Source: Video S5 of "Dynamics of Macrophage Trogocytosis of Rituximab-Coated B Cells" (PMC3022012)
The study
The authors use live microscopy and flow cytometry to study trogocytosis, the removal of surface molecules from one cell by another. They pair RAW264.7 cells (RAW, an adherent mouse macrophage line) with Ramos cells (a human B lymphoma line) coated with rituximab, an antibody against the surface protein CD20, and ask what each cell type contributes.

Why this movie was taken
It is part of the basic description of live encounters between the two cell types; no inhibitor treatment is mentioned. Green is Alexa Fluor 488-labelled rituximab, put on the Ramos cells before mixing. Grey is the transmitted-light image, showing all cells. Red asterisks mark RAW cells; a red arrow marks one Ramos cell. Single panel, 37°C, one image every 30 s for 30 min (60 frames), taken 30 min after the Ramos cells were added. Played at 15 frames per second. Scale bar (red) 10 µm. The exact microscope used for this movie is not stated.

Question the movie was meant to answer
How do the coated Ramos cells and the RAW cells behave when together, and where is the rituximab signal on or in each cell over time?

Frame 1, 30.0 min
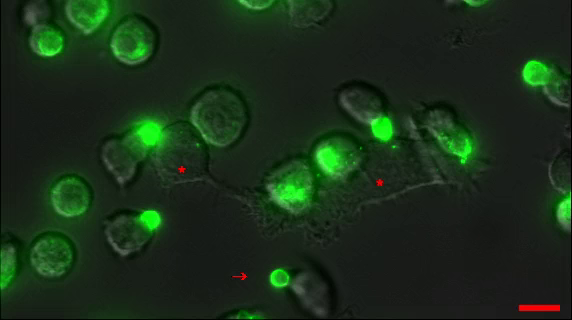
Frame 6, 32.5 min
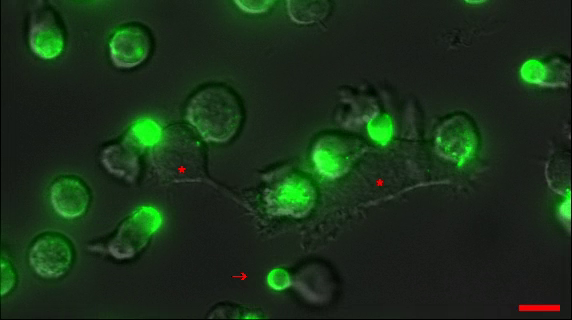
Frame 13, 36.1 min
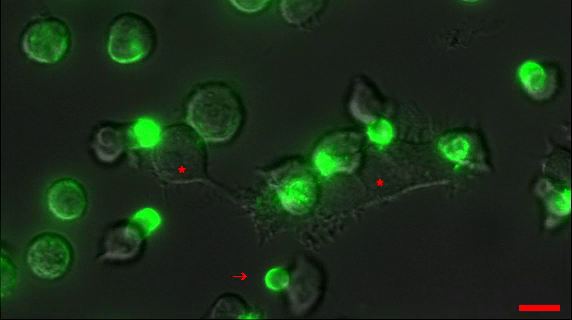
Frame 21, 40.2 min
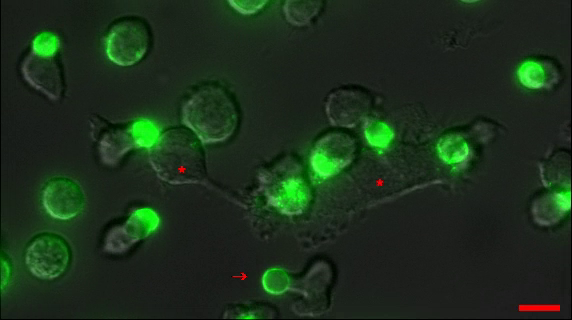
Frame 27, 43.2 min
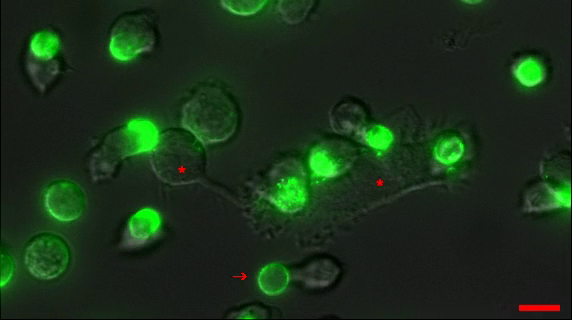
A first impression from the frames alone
The labelled rear bulb inflates until it holds a large share of the cell while the front body shrinks. Seen: the bright-rimmed bulb grows steadily from about 4.8 to 9.7 µm across, its rim dims, and the body beyond the neck becomes smaller. If both shapes are near-spherical, doubling the diameter gives about fourfold membrane area and eightfold volume, so this is more than antibody drifting. Known: uropods are usually described as narrow rear poles. Inference: cytoplasm, and perhaps the nucleus, is pushed through the neck so that the former uropod becomes the new cell body. Osmotic swelling or a giant bleb could give the same outline. A fluid-filled bleb would predict a bulb free of organelles.

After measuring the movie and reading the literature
Lymphoma cell rounds up through its labelled rear
The antibody-rich tail of one crawling lymphoma cell swells from 5 to 9 micrometres while the rest of the cell appears to lose volume, which looks like a slow, unfinished version of the reversible rounding-up the authors already describe.

What is not shown comes first. There is no cytosolic tracer, nuclear dye, z-stack or inhibitor here, so flow of cytoplasm through the neck, the fate of the nucleus and the motor are all untested. The arrowed cell also does not finish rounding before the movie ends.

What is seen is clear. The arrowed Ramos cell starts as a small, bright ball joined by a waist to a larger, dark, squirming body. The ball grows from 5.0 µm (frames 1-6) to 9.1 µm (37-48) and 9.4 µm (49-60), against 0.17 µm of jitter. Growth is not steady: it pauses at frames 7-16, and most falls between 19 and 37. The body becomes smaller in estimated volume, from 566-764 to 248-440 µm3 in eleven hand-outlined frames, but its projected area late (up to 86 µm2) overlaps the early range. Summed volume shows no upward trend, though it dips at frames 28-31. This supports exchange between the two parts without proving it.

The rim dims by more than half while the ball's summed signal does not fall. I first read this as conserved dye. The same sum changes threefold in Video S1 and rises by 70% in the S2 ball, so that claim is withdrawn. Round neighbours do not bleach.

Other cells suggest what this is. Of seven unheld polarised cells followed, four turn a labelled ball into a round cell: two at top left of this movie, the S1 cell (twice) and the S2 cell (6.7 to 11.5 µm). The arrowed cell swells without finishing, one opens late and partly, and one is uncertain because two methods disagree. Cells open and close at different times, which argues against osmotic swelling. A fluid bleb is less likely but not excluded: ball texture lies below that of two round cells and above background.

The best explanation is ordinary reversible rounding in which the labelled rear is the part that enlarges, about 80% for this cell. The first reader's suggestion that the rear becomes the new body is plausible; that the nucleus enters is unsupported, since the most structured feature stays in the front.

The authors already report that Ramos cells switch between polarised and round forms and that rituximab spreads on rounding, and Figure 1 shows it. What remains is a measurement and a remark about which end grows. An earlier lead, that a macrophage grip blocks opening, fails: one of three held poles opened to 9.3 µm.

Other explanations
(1) Fluid-filled bleb, about 10%. For: bulb texture (1.8-2.5) is below both round cells in this movie (A 2.7-3.1, B 4.8-5.3) and the neck stays tight. Against: it is well above cell-free background (0.45), and other bulbs become whole round cells. Compression and strong green limit this test; the S2 texture control was invalid because its background box overlapped cells.
(2) Osmotic or necrotic swelling, about 4%. For: round cells A and B fit slightly larger late (10.2 to 10.6, 10.9 to 11.7 µm, noisy). Against: neighbours open and close at different times (TL1 9.7 µm at frames 10-16, 5.9 at 22, 12 later), the body stays motile, and summed volume shows no upward trend.
(3) Flattening or focus at constant bulb volume, about 6%. For: no z-stack. Against: thin circular rim throughout; other cells finish at 10-12 µm, the normal round size.
(4) Rim dimming from bleaching or antibody removal. Bleaching is disfavoured by A and B. Some loss cannot be excluded, because summed signal is unreliable across shapes.

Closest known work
Nearest: PMC3022012 (source, opened). Same cells, same reversible polarised-to-round change with rituximab spreading. Left as new: only the size measurements and the remark that the labelled rear is the part that enlarges. PMC9763939 (opened at passages): live imaging of B-cell leukaemia and lymphoma lines with pronounced uropods; MCL lines are protrusive and oscillate on the spot; no bulb filling in the passages read. PMC4328143 (opened at passages): zebrafish progenitors switch reversibly to a balloon-like polarised form with myosin II activity; different cell type. PMC2808253 (abstract opening only): nocodazole-treated T cells cannot form a stable uropod and often move by blebbing. PMC7010256 (abstract opening only): CLL cells polarise spontaneously, 10-38%.

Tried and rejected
Half-maximum edge fit: failed in frame 1, inflated by halo. Automatic body masks: incomplete. Threshold diameters of A and B: capped by mask, refitted. Threshold tracking of the arrowed bulb from frame 37 and of held cell C drifted. Dye conservation: called supported at first, now withdrawn, because the sum is not conserved in S1 or S2. Macrophage-grip idea: first counted as 0 of 3 held poles opening; the edge fit shows one of three (D) opening to 9.3 µm, with A shrinking (7.2 to 5.4) and B near 7-8; too few and contradictory. S2 texture test: invalid background. Two searches gave nothing relevant.

